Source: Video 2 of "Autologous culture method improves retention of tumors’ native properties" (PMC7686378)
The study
The authors grow human tumour samples in a 3D culture made with the same patient's serum or body fluid (3D-ACM, autologous culture method) and compare it with 3D culture in fetal bovine serum.

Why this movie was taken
It records a "liquid" sample in ACM. Cells were isolated from a cancer patient's body fluid, red blood cells were removed, and the mixed suspension (cancer cells, with mesothelial and various blood cells) was seeded in a 100-mm dish on Matrigel mixed 1:1 with that patient's own fluid, which also served as medium. The legend calls the sample breast ductal carcinoma; the main text calls it lung adenocarcinoma, so the tumour type is unsure. Single grey-scale microscope view (Motic AE2000); no stain or fluorescent marker is mentioned, so cell types are not labelled. One picture every 30 min for 48 h, starting on day 2 of culture, according to the legend; the file holds more distinct frames than that implies, so time per frame is unsure. No clock or scale bar.

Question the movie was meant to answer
How do the positions, shapes and contacts of cells from the fluid change, if at all, during two days in autologous culture?

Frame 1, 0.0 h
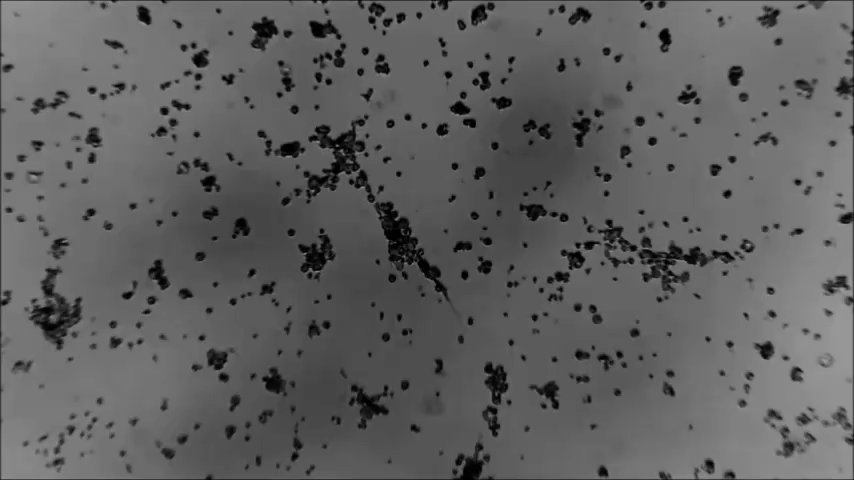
A mixed population from a patient's body fluid (cancer cells, mesothelial cells and leukocytes) is living on Matrigel blended with that same fluid, so the cells receive basement-membrane ligands (mainly laminin and collagen IV) together with the patient's own growth factors, cytokines and proteins. In other cultures on such soft gels, cells bind laminin through integrins, pull on the matrix, and either crawl toward one another or hold together through cadherins; mesothelial and other stromal-like cells often stretch into cords that neighbours gather along. The movie asks whether these cells stay scattered or reorganise their contacts over two days.

At this point, already about two days after seeding, the population is only partly assembled. Many cells are still single and round, with little sign of spreading, while others sit in clumps of a few to dozens. Two larger aggregates are drawn out into cords, and one tapers into a fine process reaching onto bare gel, which suggests that at least some cells there are attached, polarised and probably under tension. Cell sizes vary, as expected of a mixed sample, but without markers I cannot tell tumour cells from mesothelial cells or leukocytes. Nor can one frame show whether the clumps formed in culture or arrived as clusters in the fluid.

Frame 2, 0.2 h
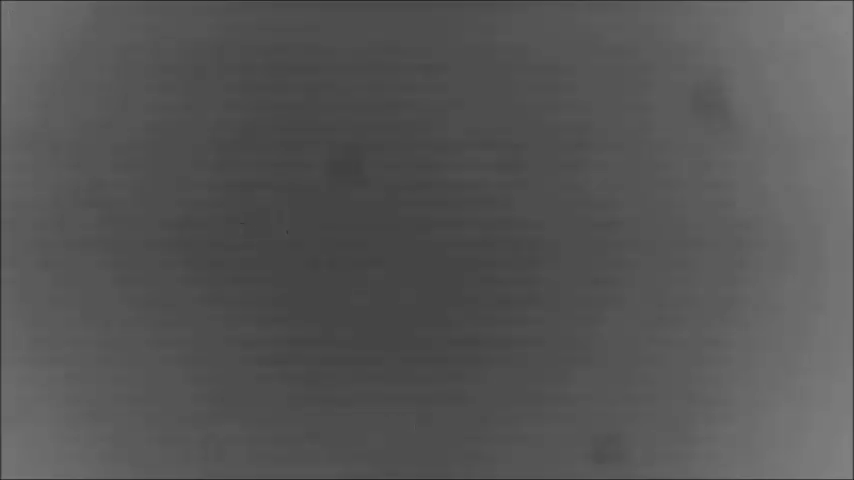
This frame gives no readable information about the cells, and I would not take it as death or detachment. Single cells, clumps and both cords disappear together across the whole field within one short step. Lysis would leave ghosts and debris and would not strike every cell type at once; detachment would leave drifting cells, and anchored cords would be expected to retract or tear rather than vanish. The view has most likely lost focus, or is a blank image, so the population's state is simply unknown here.

This also weakens one assumption in my first note: the opening picture may not be continuous with what follows (it could be a still from another time), so its cords and clumps should not yet be taken as the day-2 starting state. The next frame that resolves cells should serve as the baseline for judging whether contacts form, persist or break.

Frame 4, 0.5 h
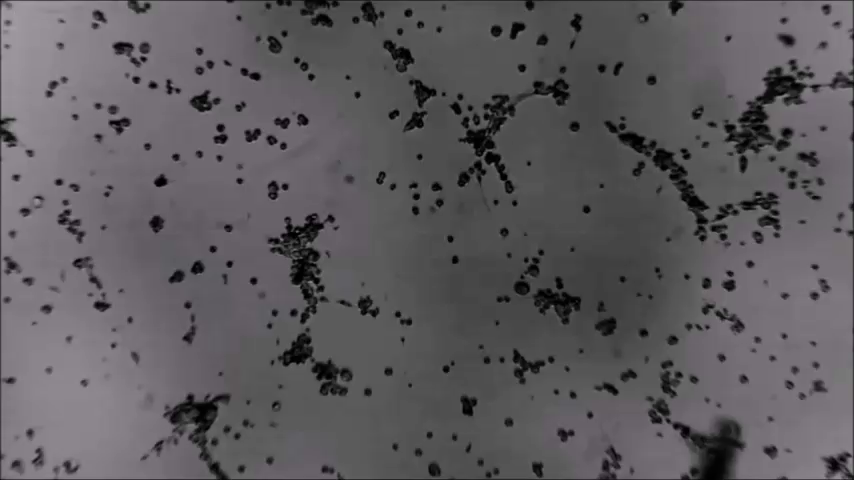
The cells are intact, so the blank view was an imaging gap rather than lysis or detachment, and this frame can serve as the baseline. Its clumps and cords cannot be laid over those of the opening picture by any shift, so that picture shows another field or another time, and nothing about growth should be read from the difference. The population is partly organised: many cells remain single and round, while others are joined into clumps and several multicellular cords, some branched.

One aggregate connects to a smaller cluster through a narrow, curved strand and sends a fine process onto cell-free gel. Such bridges suggest adhesion and probably tension between groups, with elongated cells or aligned matrix fibres as possible scaffolds. In other cultures on Matrigel, contractile cells pull matrix together beneath and between them as networks form (PMC6327038). Here, that remains a guess: no cell has yet been seen to move or join, and rounded cells along a cord may be passively stuck. Whether tumour, mesothelial or blood cells build the cords is also unresolved.

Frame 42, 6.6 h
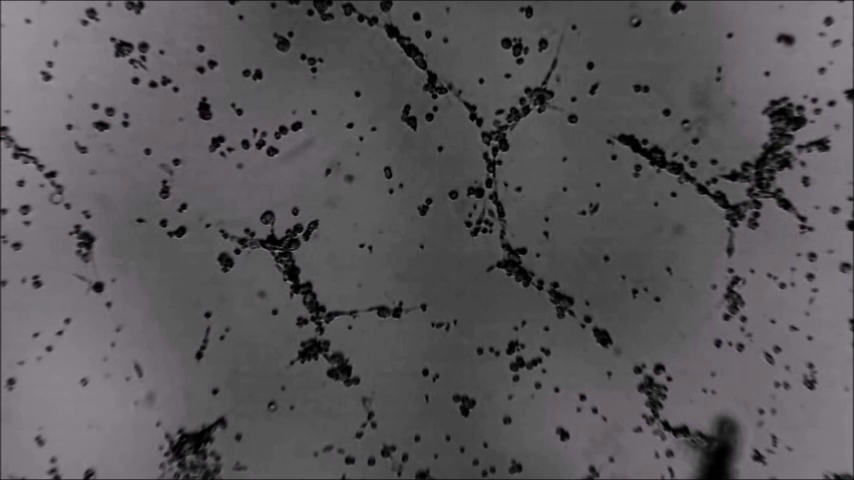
The cells are actively rewiring their contacts, joining separate groups into a branched network within hours. The central aggregate narrows and extends toward the cluster below it, with only a few cells in the gap at 4.5 h and a thin continuous link by about 5 h, while the cord above closes its gap and makes a Y-shaped junction. The bent cord to its right straightens by about 2.6 h, as expected if contractile cells pull it taut between adhesions. Contacts also break: the side strand at that cord's end is lost, and its cells regroup nearer the neighbouring aggregate, which then meets the cord. Spindle-shaped cells and thin processes extend from several cord ends, so elongated cells probably lead and pull rounder ones along.

Division is unlikely to explain such rapid joining; migration and actomyosin traction on the gel fit better, and fluid drift would not draw groups together from different directions. This answers my earlier doubt about movement, though some round cells may still be passengers. Many cells remain single, and the builders' identity is still unknown.

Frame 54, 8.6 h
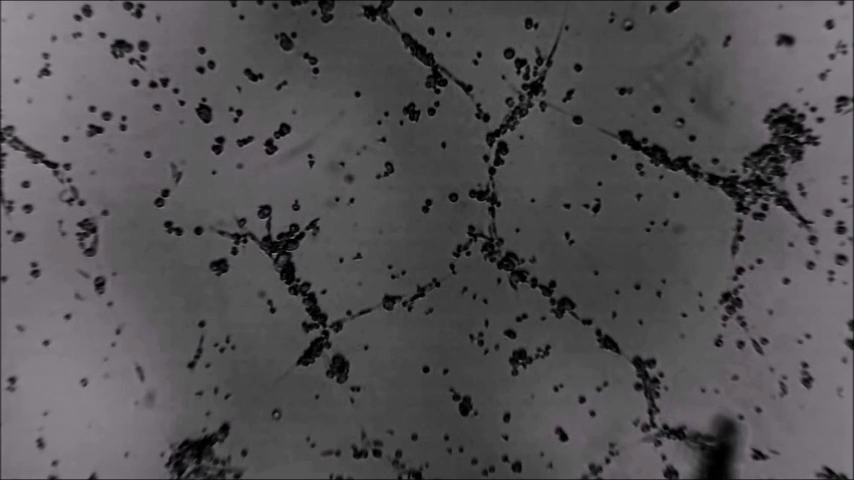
The separate cords are now being linked into a mesh, and the links form in a similar way: a thin process or spindle cell reaches across first, and in two of the three links round cells then line up behind it. The side strand of the left-hand cord swings toward the central cord from about 7.6 h and has nearly or just met it by 8.6 h, while the central cord's lower end, tipped by a spindle cell, closes its gap with the next cluster by about 8.3 h. The free tip of the right-hand cord holds out a very fine process toward the Y-junction, so far with almost no cells on it. In Matrigel cultures of melanoma cells, single bridging cells likewise connect aggregates before others join them in a contracting cable (PMC5338862). Growth along such straight paths fits guidance by traction-aligned matrix, although fibres are not visible.

The right-hand aggregate also compacts, its separate prongs drawing into one mass, probably through cell–cell adhesion and contraction. Its downward process seems to touch the cluster below at about 7.9 h, but no continuous link persists. Meanwhile, small cells on open gel change position at almost every step without joining; they could be motile leukocytes or loose cells drifting.

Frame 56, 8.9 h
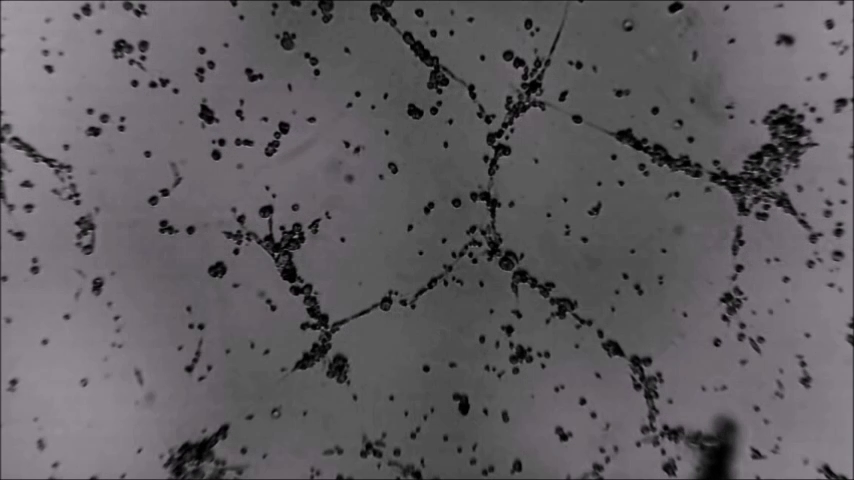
The side strand of the left-hand cord now runs almost unbroken into the central cord's lower junction, so the contact left uncertain at 8.6 h looks established and the two cords are becoming one network. Its cells lie along a narrow path, as expected if the strand is tightened by contraction after adhering at both ends, although a few cells moving into line would look similar.

The fine process between the right-hand cord and the Y-junction persists, with just one or two round cells on it, so this link is at an earlier stage. At the left-hand cord's free ends, the upper side branch is drawn in and the thin lower process looks shorter. Unanchored protrusions commonly extend and withdraw repeatedly, so one step cannot show that they are being given up in favour of the bridges.

Small cells below that cord shift individually without joining it, whereas larger clumps barely move. Active crawling by leukocytes would fit, but drift remains possible.

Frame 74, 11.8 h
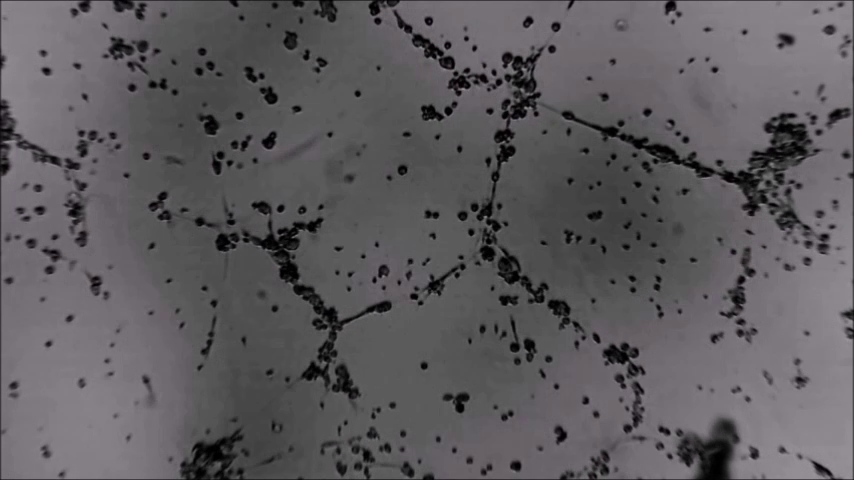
The network is being remodelled rather than simply growing: some cords capture neighbours while bridges elsewhere loosen. The left-hand cord's upper end sends a straight process outward, and by about 10.4 h small groups that had been separate, including a compact clump, lie along it. Fine processes then appear above and below this new node, the lower one pointing at elongated cells. The right-hand cord advances most of the way along its fine process toward the Y-junction, supporting the "process first, cells behind" sequence.

My 8.9 h reading of a settled bridge between the left-hand and central cords was too strong: a gap opens in it after about 10.9 h. The central cord's lower arm also thins while its far cells bunch up. Competing tension, with weak adhesion between round cells, would explain both breaks; cells migrating toward stronger anchors is an alternative. The Y-junction's left arm shifts upward into the junction, as if pulled to a shorter path.

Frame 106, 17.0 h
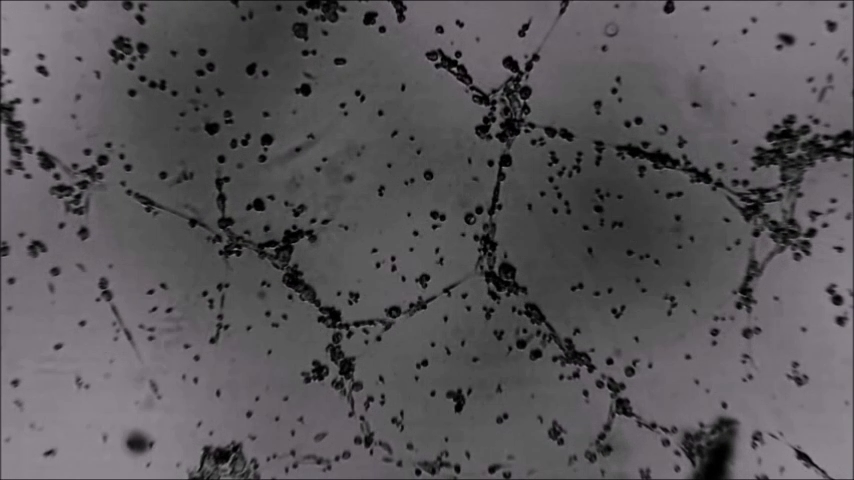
The network is closing into loops, as most bridges that were loosening are repaired and then tightened. The gap in the bridge between the left-hand and central cords refills by about 13.6 h and becomes a thin, smooth strand. The central cord's lower arm straightens as its far node shifts downward and joins the next cluster, so the breaks I described at 11.8 h were temporary rather than lasting failures of adhesion.

The left-hand cord's upper end lengthens steadily toward the far-left aggregate, whose scattered cells draw together to meet it, although a small gap remains. The bare process above its node gains round cells, and an isolated pair sends a long, straight process almost to an elongated cell, again fitting guidance along tensed matrix.

Tension is also redistributed: the Y-junction's left arm shortens into a compacting junction, losing its outer end, while the right-hand cord bows and a narrow gap opens near that junction, probably as its aggregate pulls apart and links downward.

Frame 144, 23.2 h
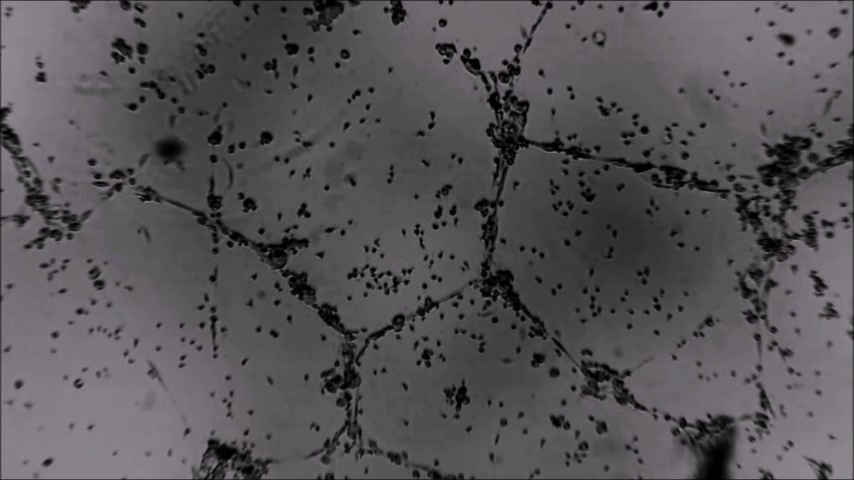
The cords are settling into a polygonal mesh under tension, with links that are exchanged rather than fixed. The right-hand cord stays separated from the Y-junction until about 21 h, then rejoins by 22.2 h and runs almost straight. The right-hand aggregate extends a strand downward that nearly reaches the lower-right mass, almost closing a large loop. The left-hand cord's lower end straightens into a three-way junction, as expected if opposing pulls balance.

The far-left contact shows the turnover. Spindle cells bridge it by about 19.1 h, but it parts by 21.1 h as the aggregate draws into a straight cord; an elongated cell then reaches back from that cord's lower end. Contraction outpacing weak adhesion could explain this, as could spindle cells migrating away.

One correction: the isolated pair's "process" was probably a separate spindle cell, since it moves away while the pair stays rounded.

Meanwhile the loops are filling. Very small, separate cells have become more than half again as numerous as at 17.0 h, while larger single cells have not increased comparably, so one class of cell is being added; division, arrival from elsewhere or release from clumps would all do this.

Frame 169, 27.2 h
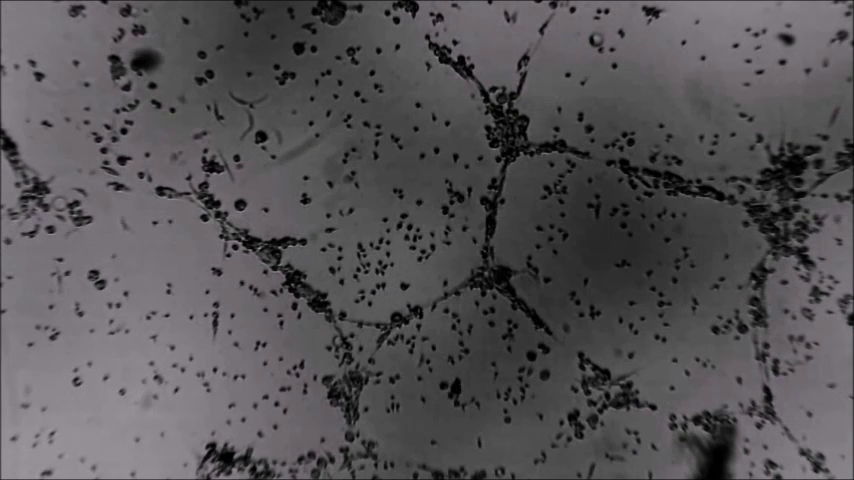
The mesh is now coming apart at its weakest links, so my 23.2 h reading that it was settling was premature. The central cord's lower arm parts from the cluster below by about 23.8 h. Its free end then draws back into a short, thick stub while that cluster bunches up on its own. The left-hand cord's upper tip likewise leaves the small group beside it, then shortens and thickens over the next hours as that group scatters into single cells. Withdrawal on both sides of a gap fits release of contractile tension when adhesion between cells, or to the gel, gives way; active migration could contribute.

Later, the right-hand cord reopens its gap near the Y-junction, and the left-hand cord's lower branches fade as their node compacts. The bridge to the central cord survives, but now meets the left-hand cord higher up, leaving the lower arm only loosely attached. The right-hand aggregate's downward strand also persists and lengthens past the lower-right mass, so loss is selective. Widespread death is unlikely, though I cannot exclude some.

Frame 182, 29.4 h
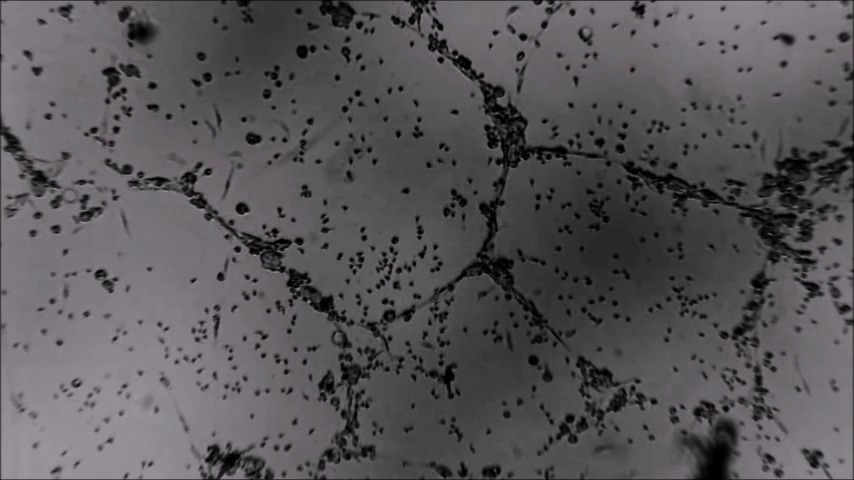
The mesh is repairing several links that had just failed, so the coming apart I described at 27.2 h was another round of turnover, not a general collapse. The central cord's lower stub thins and lengthens again from about 28.7 h and meets the cluster below by 29.4 h, along the path it had withdrawn from. Reusing that path would fit a surviving track of aligned matrix, though none is visible. A thin strand also closes the right-hand cord's gap beside the Y-junction.

At the left-hand cord's upper tip, loose spindle cells line up end to end and join the cord by about 28.2 h, extending it toward the far-left aggregate without yet making a continuous bridge. By 29.4 h the tip is again separating from its outermost cells. This favours recruitment of individual elongated cells over outgrowth alone.

Elsewhere, contacts weaken: the Y-junction's upper right arm becomes sparse while its upper left arm thickens, and the right-hand aggregate's downward strand loses continuity toward its far end. Cells or tension are probably shifting between arms.

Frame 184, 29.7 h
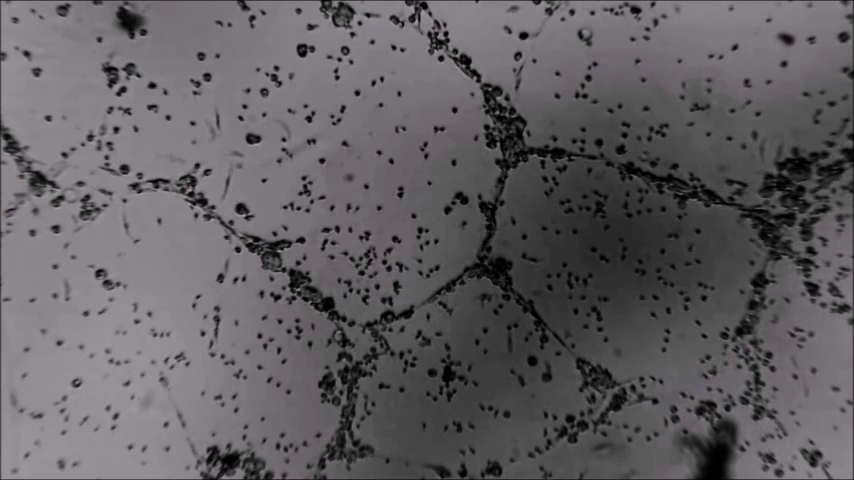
The network's main cords hold while individual links keep turning over. The bridge from the central cord now meets the left-hand cord as a more continuous strand, and round cells gather into a tighter column along the lower arm, which I had called loosely attached. Cells in the cluster below the central cord also line up into a clearer strand leading away from it, so the restored contact there persists. In contrast, the left-hand cord's upper tip loses more of its connection to its outermost cells, continuing the separation seen at 29.4 h.

Small round cells inside and outside the loops change position individually, and a small clump below the bridge loosens, while nearby spindle cells and cords barely move. This rules out a shift of the whole gel and probably reflects motile, weakly adherent cells such as leukocytes, although passive drift remains possible. The spindle cells are evidently better anchored.

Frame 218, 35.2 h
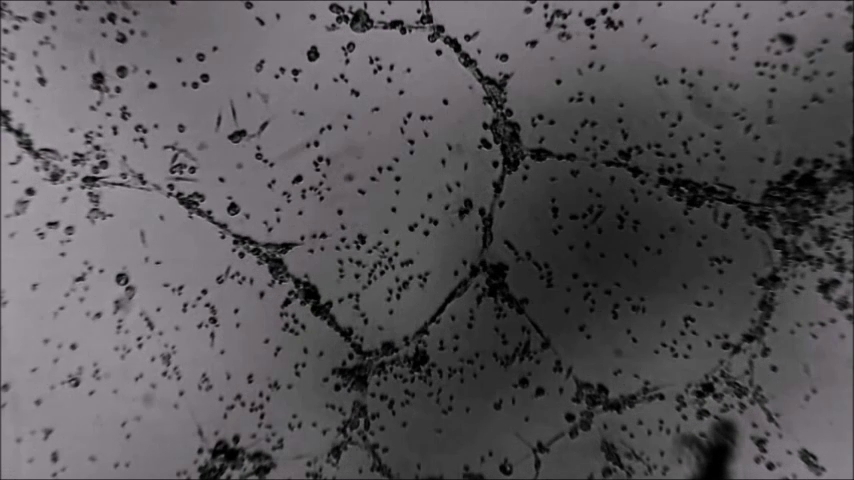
The network is closing its remaining loops and pulling the new sides straight, so the parting I described at the left-hand cord's tip was only temporary. Cells reconnect there between 30.6 and 31.5 h, then the arched end flattens. By 35.2 h, slender, aligned spindle cells span to the far-left aggregate while round cells thin out along the span, which supports elongated cells as the likely load bearers.

The bridge between the left-hand and central cords also straightens. Their shared junction moves down as the lower arm shortens and splits, consistent with stronger pull from that arm. The small clump below keeps together after its earlier loosening and reaches the bridge by about 34 h, through migration, traction on the gel, or both.

From about 33 h, the right-hand aggregate's downward strand bows toward the cluster below the central cord, leaving only a sparse gap. Meanwhile the central arm to that cluster thins near its end, and the Y-junction's upper right arm has faded, so turnover continues.

The very small separate cells are still increasing, to almost twice their number at 23.2 h, but the cords have not shrunk to match. Release from cords alone therefore seems insufficient, and division, arrival or settling onto the gel probably contributes.

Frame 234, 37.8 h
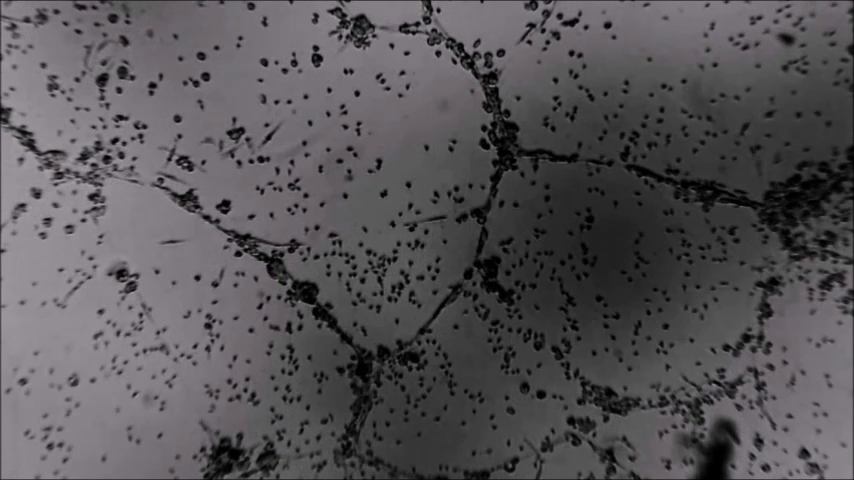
The network is trading one route for another: as old links fail, a new one forms along a different path. The central cord's lower arm breaks by about 36.5 h, leaving a stub and scattered round cells. The cord then runs more directly into the bridge, as expected once that sideways pull is lost. The right-hand aggregate's downward strand fills its sparse lower gap by about 36 h but loosens from the aggregate at nearly the same time, so that loop still does not close. A spindle cell near the break does not restore a continuous link.

Meanwhile, the left-hand cord's split lower arm gathers into one column and, from about 37 h, continues as a curved strand toward the cluster below the central cord. A small clump also joins the central cord, where a thin process then extends into the loop. The right-hand cord becomes slimmer and smoother as round cells thin out, further support for aligned elongated cells carrying the load, with round cells only loosely held.

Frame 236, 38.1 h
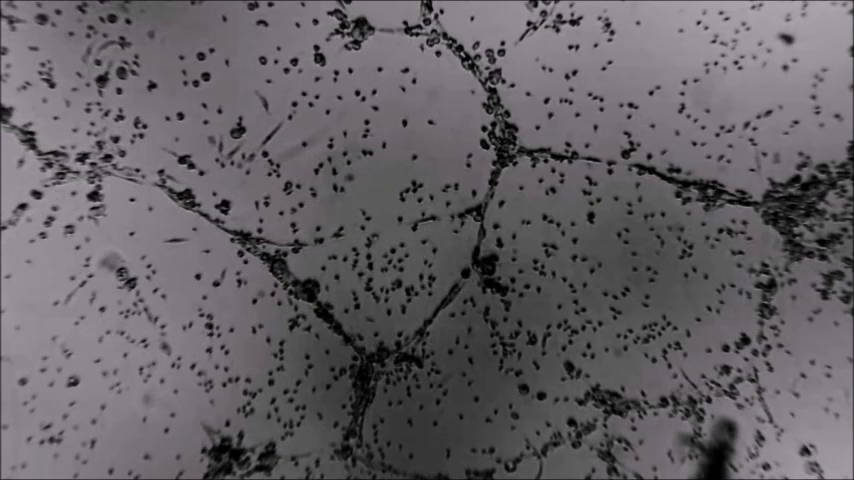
The anchored network holds its shape while loosely attached cells rearrange around it. The main cords and junctions barely move, but almost every small round cell inside and outside the loops changes position. This again separates load-bearing cords from weakly held cells, probably leukocytes, that crawl or drift. The even shading also changes abruptly, so a longer recording gap or disturbance of the dish could exaggerate this reshuffling.

A possible new cross-link is starting: the left-hand cord's side process reaches farther into the central loop, toward the thin process from the central cord. They do not touch, and traction-aligned matrix guiding them is only a guess. The left-hand cord's lower arm looks smoother, and cells beyond its curved strand line up more continuously toward the cluster below the central cord, consistent with recruitment to that newer route.

Elsewhere, the chain of round cells above that cluster disperses, the right-hand aggregate's downward strand stays detached, and a narrow gap remains in the right-hand cord.

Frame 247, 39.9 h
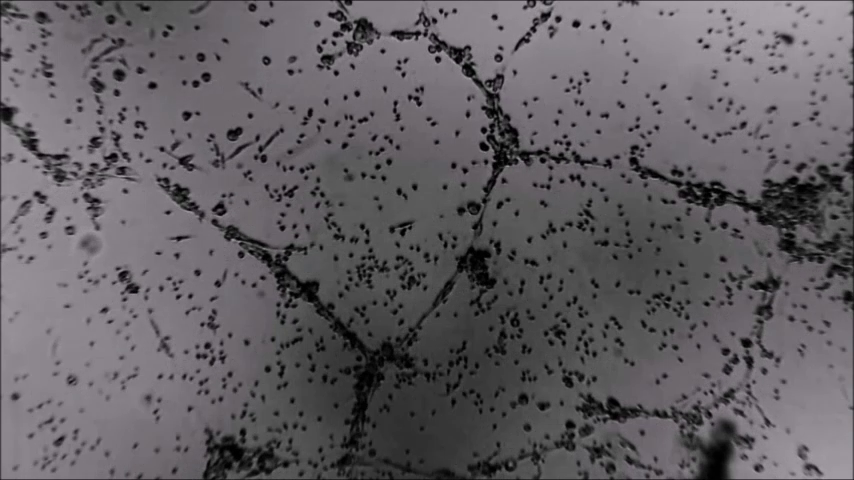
The network swaps links again: it gives up the cross-link I thought was starting at 38.1 h and rebuilds routes elsewhere. The left-hand cord's side process shortens late in the interval. The central cord's process comes apart into a rounded cell held on the cord and a lone spindle cell in the loop, so it was probably a chain of loosely joined cells rather than one extension.

Meanwhile, cells below the right-hand aggregate gather into a narrower curved strand that bends into the lower-right mass, nearly closing that side of the large loop. At the Y-junction, the faded upper right arm is being re-formed: a large cell beside the junction elongates toward it from about 38.4 h, with spindle cells lined up beyond. Polarisation along tension or aligned matrix would fit, though neither is visible.

The left-hand cord's span to the far-left aggregate thins to a narrow gap, while the main junctions barely move and the small round cells reshuffle each time the picture is renewed.

